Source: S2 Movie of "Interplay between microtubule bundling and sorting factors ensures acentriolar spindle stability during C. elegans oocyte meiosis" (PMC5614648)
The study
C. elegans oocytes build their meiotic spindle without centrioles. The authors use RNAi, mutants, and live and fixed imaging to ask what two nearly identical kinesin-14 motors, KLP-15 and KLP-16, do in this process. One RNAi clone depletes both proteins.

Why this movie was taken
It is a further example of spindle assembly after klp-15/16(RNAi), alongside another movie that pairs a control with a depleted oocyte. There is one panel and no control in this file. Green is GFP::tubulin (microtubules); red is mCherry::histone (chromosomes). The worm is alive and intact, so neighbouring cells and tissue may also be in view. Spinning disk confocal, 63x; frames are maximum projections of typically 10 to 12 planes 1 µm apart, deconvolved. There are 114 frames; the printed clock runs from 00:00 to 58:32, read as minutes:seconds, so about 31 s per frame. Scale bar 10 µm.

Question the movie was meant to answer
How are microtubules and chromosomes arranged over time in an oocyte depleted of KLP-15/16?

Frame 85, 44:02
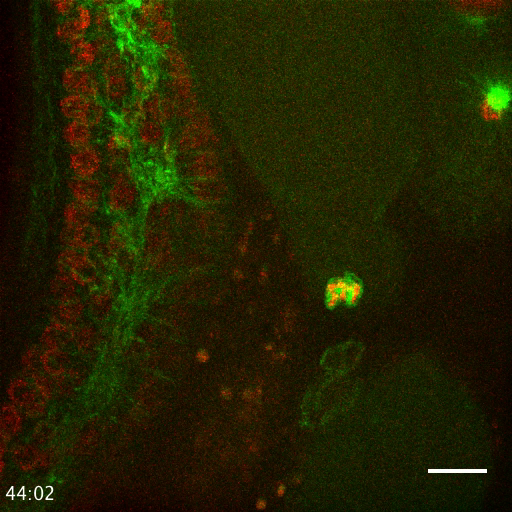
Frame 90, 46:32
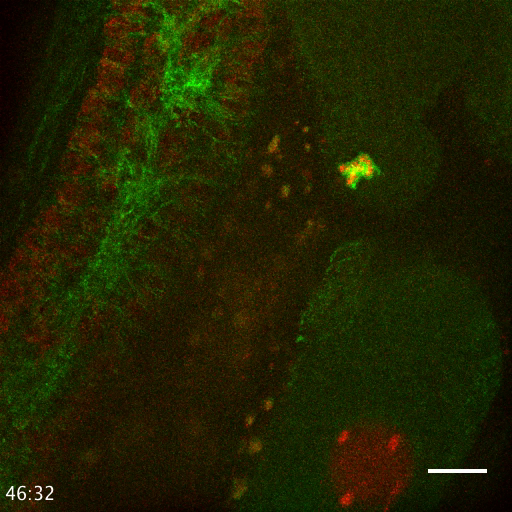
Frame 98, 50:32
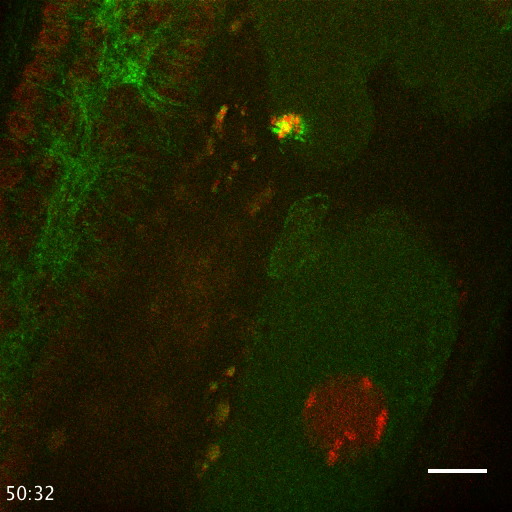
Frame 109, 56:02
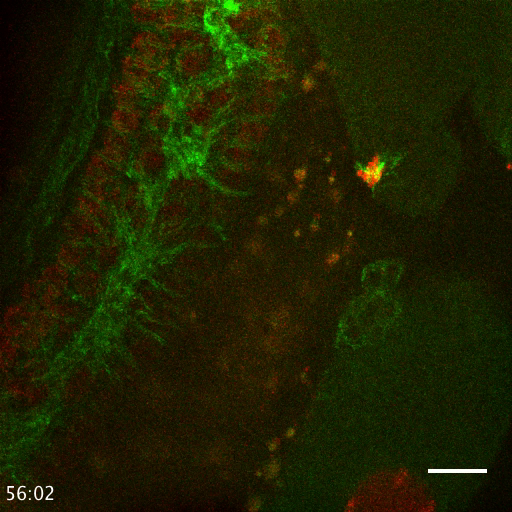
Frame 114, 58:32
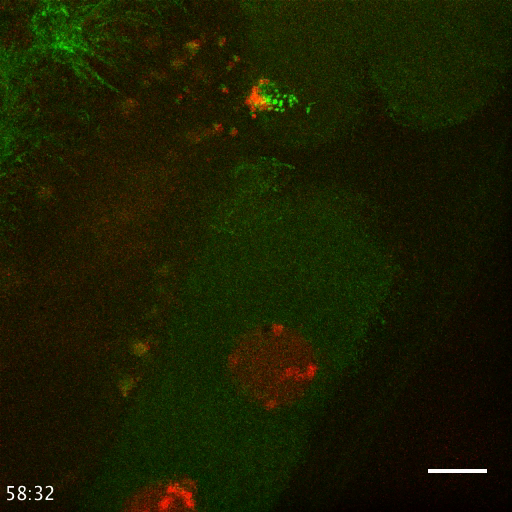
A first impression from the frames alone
The apolar array becomes one-sided late: chromosomes near the cortex, microtubule tufts pointing inward. Seen: after more than 40 min without an axis, tufts persist mainly on the interior side from about 47:32 to the end, while histone packs near the cell edge with little tubulin outside it. The pattern survives repeated tissue shifts. Known: in normal meiosis, APC activation precedes spindle shortening and dynein-dependent movement that places one pole at the cortex. Inference: the cortical capture programme may still operate on an array without poles, turning it into a monopolar, half-spindle-like structure. Anaphase crosslinkers such as SPD-1 bundling on one side, or simple contact with the cortex, are alternatives.

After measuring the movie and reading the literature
Chromosomes end at cell edge, microtubules trail inward
In two of the three worm eggs lacking the motors KLP-15/16 that were filmed with labelled microtubules, the shapeless microtubule ball shrank and ended one-sided, with the visible chromosomes near the cell edge and the remaining microtubules on the inner side; why is untested.

Oocytes expel chromosomes by placing one end of the spindle at the cell edge. Without KLP-15/16 the spindle has no organised ends, so what a shapeless array does at division is worth asking.

What could not be tested comes first. No marker stages these frames as anaphase, none gives microtubule polarity, and nothing tests dynein. In S2, the movie in question, chromosomes show no measurable net approach to the edge: 1.95 um in frames 70-80 and 1.95 um in frames 103-113, with unreliable fits between.

The end state is real. It appears in two of three tubulin-labelled RNAi oocytes. In S2 the array shrinks from about 44 to 20 um2, and the inner share of non-chromosomal tubulin goes from 0.58 and 0.44 to 0.66 and then 0.87 in frames 103-113. It is steady only from about frame 102; frames 92-101 vary. Colour misregistration is at most about 0.04 um against an offset near 0.8 um. The last frame is distorted and ignored.

In S1, chromosomes begin 4-5 um from the edge with most tubulin on the cortical side, and end within 0.7 um with tubulin on the inner side, 0.79-0.97. That inversion is one oocyte, and its residual tubulin is diffuse rather than bundled. The third oocyte, S6, segregates along two axes instead, and in S7 SPD-1 bundles align and chromosomes part. The one-sided state is one outcome, not the rule.

The most economical reading is a failed anaphase beside the cortex. The paper reports early-anaphase shrinkage, SPD-1 bundling, and by my reading of Fig 5B about a third of spindles not separating chromosomes. This is inference for these two oocytes. Whether chromosomes are pulled, or a shrinking ball settles on the wall, is undecided: S1 favours movement, S2 does not. A half-spindle is not shown, since no focus is visible and ASPM-1 is rarely pole-like in this condition. A second set outside the imaged planes is not excluded.

The paper's Fig 1B stops at 24:25, and what I read does not describe this orientation, though Fig 6B plots occasional loss of the maternal pronucleus. S2 Fig was not opened. The nearest opened work is whole-complement extrusion in klp-18 oocytes and shrinking apolar arrays at the cortex in cohesin mutants. What remains new is the measured orientation, and the inversion in one oocyte. It is a new case of a known kind.

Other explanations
1. Cortical capture by dynein or another pull, as the main cause. For: in S1 chromosomes pass from the inner to the outer side of the tubulin. Against: no marker; S2 shows no net approach. 0.15; it may also act within the best explanation.
2. Passive geometry: a shrinking ball at a wall has room for microtubules only inward. For: S2, no approach. Against: S1 began with tubulin mostly on the cortical side. 0.12 alone.
3. Segregation with the second set outside the projected planes. For: S6 and S7 separate along odd axes; S2 histone mask area falls from about 16 to 12-13 um2. Against: no second mass appears by the end of S1 or S2. 0.1.
4. Channel shift, drift or focus: rejected by granule registration and repetition in S1; under 0.03.

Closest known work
Nearest: PMC7571700 (opened): klp-18 oocytes fail to segregate but chromosomes were retained in a meiosis I polar body in 17/20; mei-1 arrays are apolar but usually fail extrusion. Same: bipolarity and segregation are not needed to place chromosomes for expulsion. Differs: other genes, focus on the contractile ring.
PMC9632809 (opened): apolar cohesin-mutant spindles are cortical, shrink on time and do not separate chromosomes. Same: shrinking apolar array at the cortex. Differs: one-sided tubulin not described in the passages seen.
PMC4481507 (opened): klp-18(RNAi) monopolar anaphase, chromosomes move to a true central pole.
PMC5614648 (opened): source paper, same movies.
PMC7577052: not available.
Left as new: only the measured one-sided orientation in klp-15/16(RNAi) (2 of 3 oocytes) and the inversion in one (S1).

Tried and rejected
First analysis script crashed on the scale bar and was rerun. Approach to the edge in S2 was tested and not found. S1 frame 34 gave a failed edge fit and was dropped. Tubulin intensity was not used because of saturation. Channel misregistration was tested and rejected. Frame 114 excluded as motion-distorted. Early S2 frames (20-39) show haze often to one side, so one-sidedness by itself is not unique to late frames. Half-spindle reading rejected as unproven: no focus seen.

